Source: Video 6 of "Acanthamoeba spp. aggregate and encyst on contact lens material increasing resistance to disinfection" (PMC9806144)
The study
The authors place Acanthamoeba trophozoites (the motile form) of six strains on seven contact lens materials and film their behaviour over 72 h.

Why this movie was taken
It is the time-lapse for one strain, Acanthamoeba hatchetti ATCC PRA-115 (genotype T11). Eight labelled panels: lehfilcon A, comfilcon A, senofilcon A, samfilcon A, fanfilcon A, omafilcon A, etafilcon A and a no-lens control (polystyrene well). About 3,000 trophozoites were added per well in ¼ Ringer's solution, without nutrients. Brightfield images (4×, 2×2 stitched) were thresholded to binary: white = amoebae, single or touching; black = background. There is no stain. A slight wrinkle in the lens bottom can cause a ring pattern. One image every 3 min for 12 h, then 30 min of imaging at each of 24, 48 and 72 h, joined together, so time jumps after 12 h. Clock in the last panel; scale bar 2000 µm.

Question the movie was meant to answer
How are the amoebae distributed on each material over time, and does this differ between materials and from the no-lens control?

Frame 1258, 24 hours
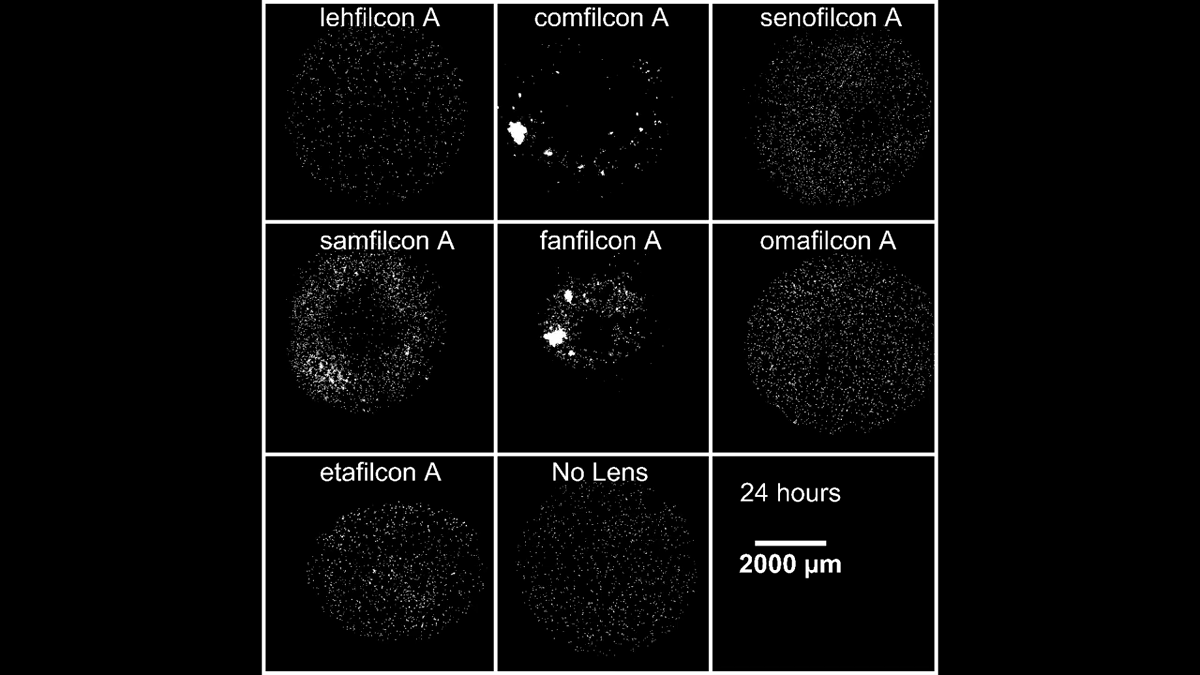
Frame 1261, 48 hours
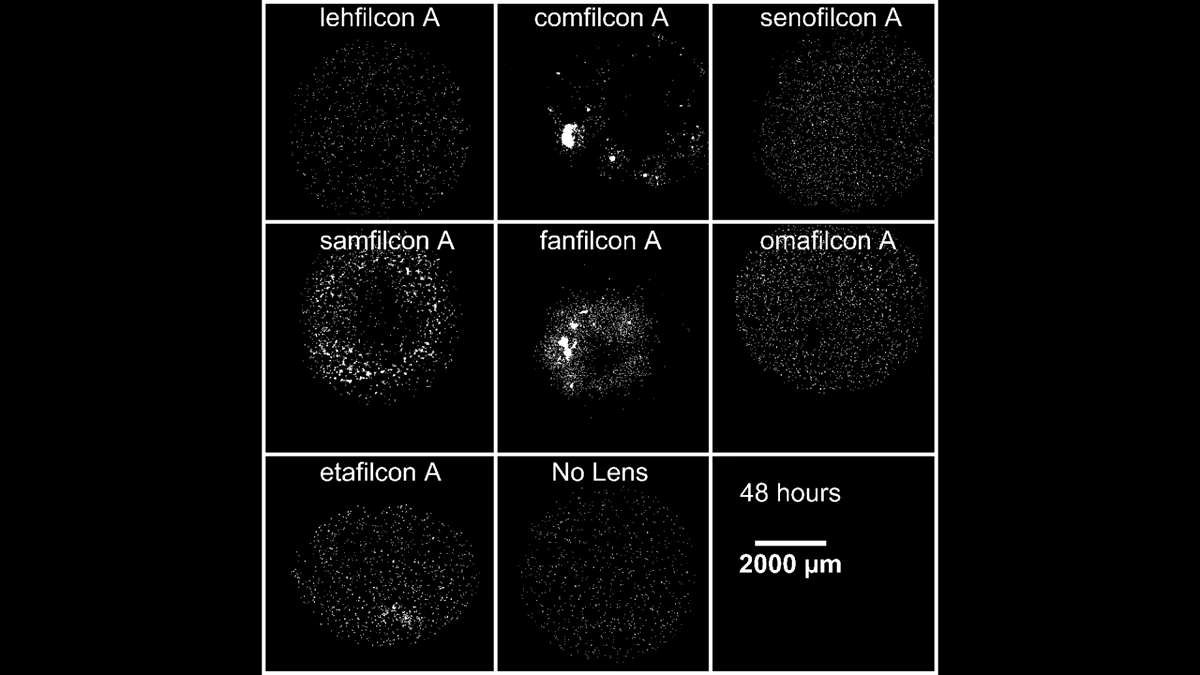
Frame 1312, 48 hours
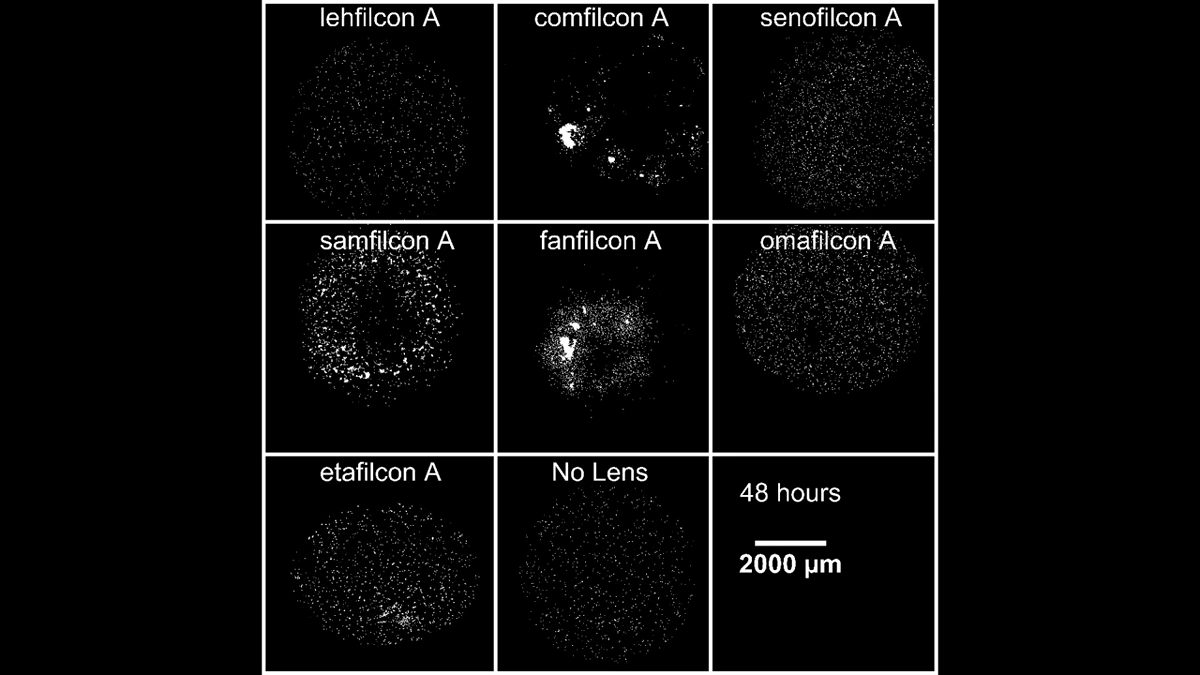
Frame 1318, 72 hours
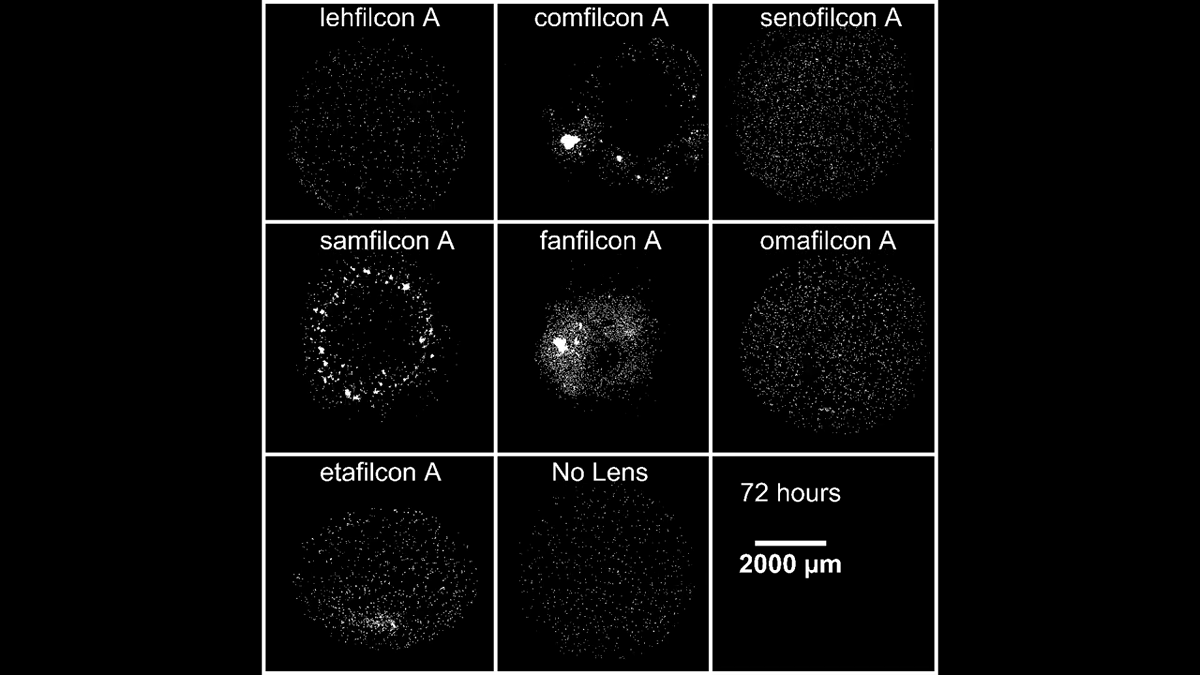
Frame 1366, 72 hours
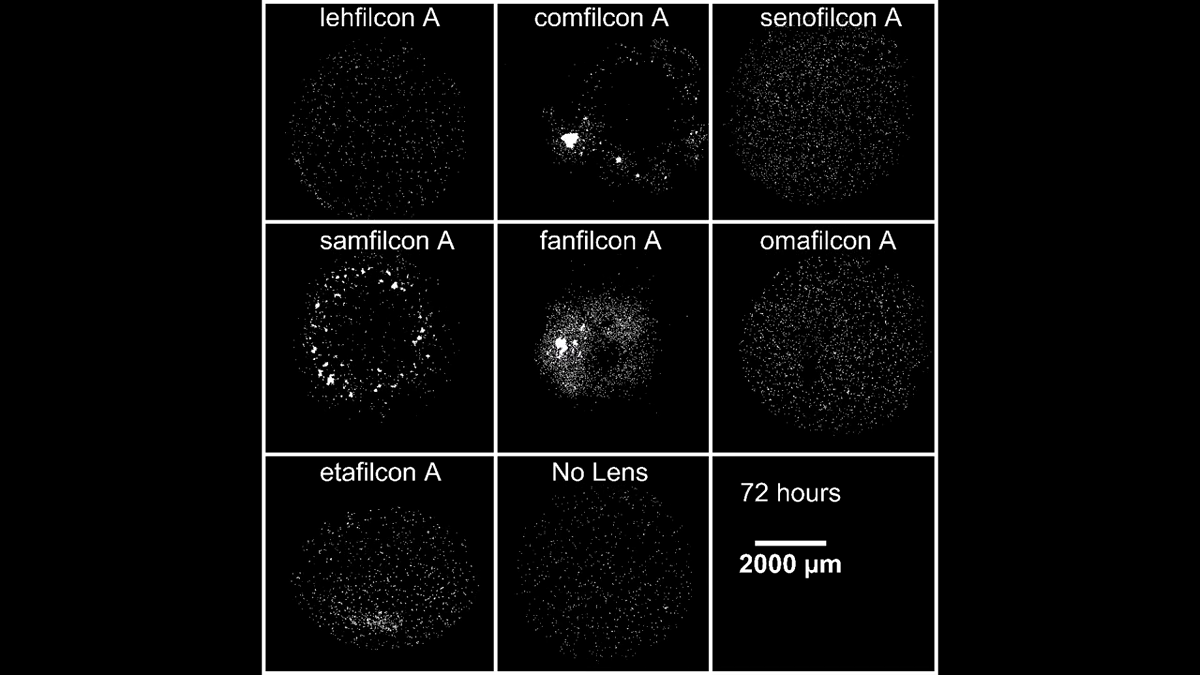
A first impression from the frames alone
A dense haze of fine specks appears between 24 and 48 h as the main aggregate shrinks. Seen: at the end of the 24 h session the lens carries compact masses with sparse loose cells. At the first 48 h frame, a wide haze of fine specks surrounds a narrower, notched mass. By 72 h the haze is thicker and broader and the mass about 400-500 µm. Inference: a multilayered aggregate may release cells en masse, shed cysts or rounded cells, or feed some cells by cannibalism. Cells previously stacked or out of focus could also become detectable. A burst release on a lens that first concentrated the amoebae would matter for transfer to the eye.

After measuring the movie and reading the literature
Clumped amoebae come apart; strain label looks swapped
In one well, clumped amoebae on one contact-lens material gave way over three days to a haze of single-cell-sized specks, an effect the authors already plot for strain ATCC 50703, whose published pictures match this movie although the file carries another strain's name.

The haze is real, in the one fanfilcon A well filmed. From 24 to 72 h the big masses shrink and single-cell-sized specks fill the disc around them. Loose signal goes from 526 at 24 h to 1096 at 48 h and 1466 at 72 h; mass signal falls from 325 to 212 to 125. The specks are densest beside the mass and refill the early footprint.

What cannot be tested comes first. There are no raw images, stain or single-cell tracks, and most of 12 to 72 h was not filmed. Where the specks come from, whether some are cysts, and how they leave are therefore inferred.

A sudden burst is not needed. Loose signal already climbs about 21 units per hour in the continuous film from 6 to 12 h; later averages are 16, 24 and 15 per hour. A pulse hidden in an unfilmed gap cannot be ruled out. The pattern loses about half its correlation in about 25 min, so much of it probably moves, though less than free cells on plastic.

Some numbers go against a plain mass-to-haze transfer. The mass grew between 12 and 24 h. From 24 to 72 h it lost only a fifth of the area the haze gained. No 30 min session shows release directly. Total area ends 5-16% above the fullest other wells, so stacked cells must have spread out, or another source added to them. Comfilcon and etafilcon brighten too at 48 h, while four panels do not, so a focus change is at most a part.

The exact event recurs in 0 of 4 other strain movies; loosening of some clump on some lens appears in 3 of 4.

The source paper already has it. By eye, nine of nine distinctive lens-times in this movie match Figure 5B, labelled ATCC 50703. Figure 5C, labelled PRA-115, matches Video 5. The files or captions of Videos 5 and 6 therefore look exchanged; I could not register the images to prove it. For ATCC 50703 the paper states that spheroids were the least stable and later deaggregated, and Figure 3I shows the fanfilcon count rising at 24, 48 and 72 h across six replicates. A later paper by the group finds T5 the smallest and fastest genotype, which fits crawling out, by my inference.

So the finding is true, expected for ATCC 50703 and already plotted. The useful remainder is the label: the authors should confirm the strain before this file is used as evidence about A. hatchetti.

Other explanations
1. Focus or threshold change reveals hidden cells: about 10% as main cause; a minor contribution is likely. For: lenses shift between sessions, Methods admit focal-plane differences, and comfilcon (283 to 391) and etafilcon (933 to 1025) also rise from 24 to 48 h. Against: senofilcon, samfilcon, omafilcon and no lens stay flat or fall; rise begins in continuous film; six-replicate mean rises too.
2. Burst release between 24 and 48 h: about 10%. For: that interval has the highest average rate (24/h), and a pulse inside an unfilmed gap cannot be excluded. Against: rise is already under way at 6-12 h and goes on after 48 h at similar averages, so no burst is needed.
3. Shed cysts, rounded cells or debris as main content: about 10%. For: median speck signal falls 0.74 (0.35 h) to 0.49 (72 h), while omafilcon stays near 0.68; haze moves less than no-lens cells. Against: fully dispersed senofilcon (0.42) and no lens (0.43) dim as much; the pattern rearranges, though lens drift beyond 2 px could add to that.
4. Division, with or without cannibalism: about 5%. For: fanfilcon total at 72 h (1784) exceeds the largest of the other wells (samfilcon 1704, omafilcon 1534), by 5-16%. Against: no nutrients; authors saw no fission by count on lehfilcon A and polystyrene, not tested on fanfilcon.
Contributors may overlap.

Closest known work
PMC9806144 (source; opened, passages plus Figs 3 and 5): nearest known, and the same experiment and the same panel. It plots the rising count and names deaggregation. Left over: the early onset on fanfilcon is visible in Fig 3I but not discussed, and the movie label conflict.
PMC12626805 (opened, passages): same group and strains on plain plates. T5 (ATCC 50703) is the smallest (about 16 um) and fastest genotype; T11 (PRA-115) has relatively high encystment. Fits cells crawling out of clumps; no lenses or aggregates studied.
PMC12298998, PMC9965617 (search openings only, a check, not opened): T5 on Vero cells; motility after disinfection. No aggregate dispersal in the text shown.

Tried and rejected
Counting single specks: abandoned, cells are about 1 px and peak counts saturate in dense haze. Speck size as a cyst test: inconclusive, senofilcon and no lens dim like fanfilcon but omafilcon does not. Duplicate images: each 3 min image is held for about 5 movie frames (100 frames per hour), so short lags span one or two real images; my first draft said about 3. Total area as proof against growth: withdrawn, because fanfilcon ends 5-16% above the other wells. One fixed panel layout for all movies did not fit, so the grid was detected per movie. Checks include some printed label; a check excludes it. Video 4 not opened (limit of five).

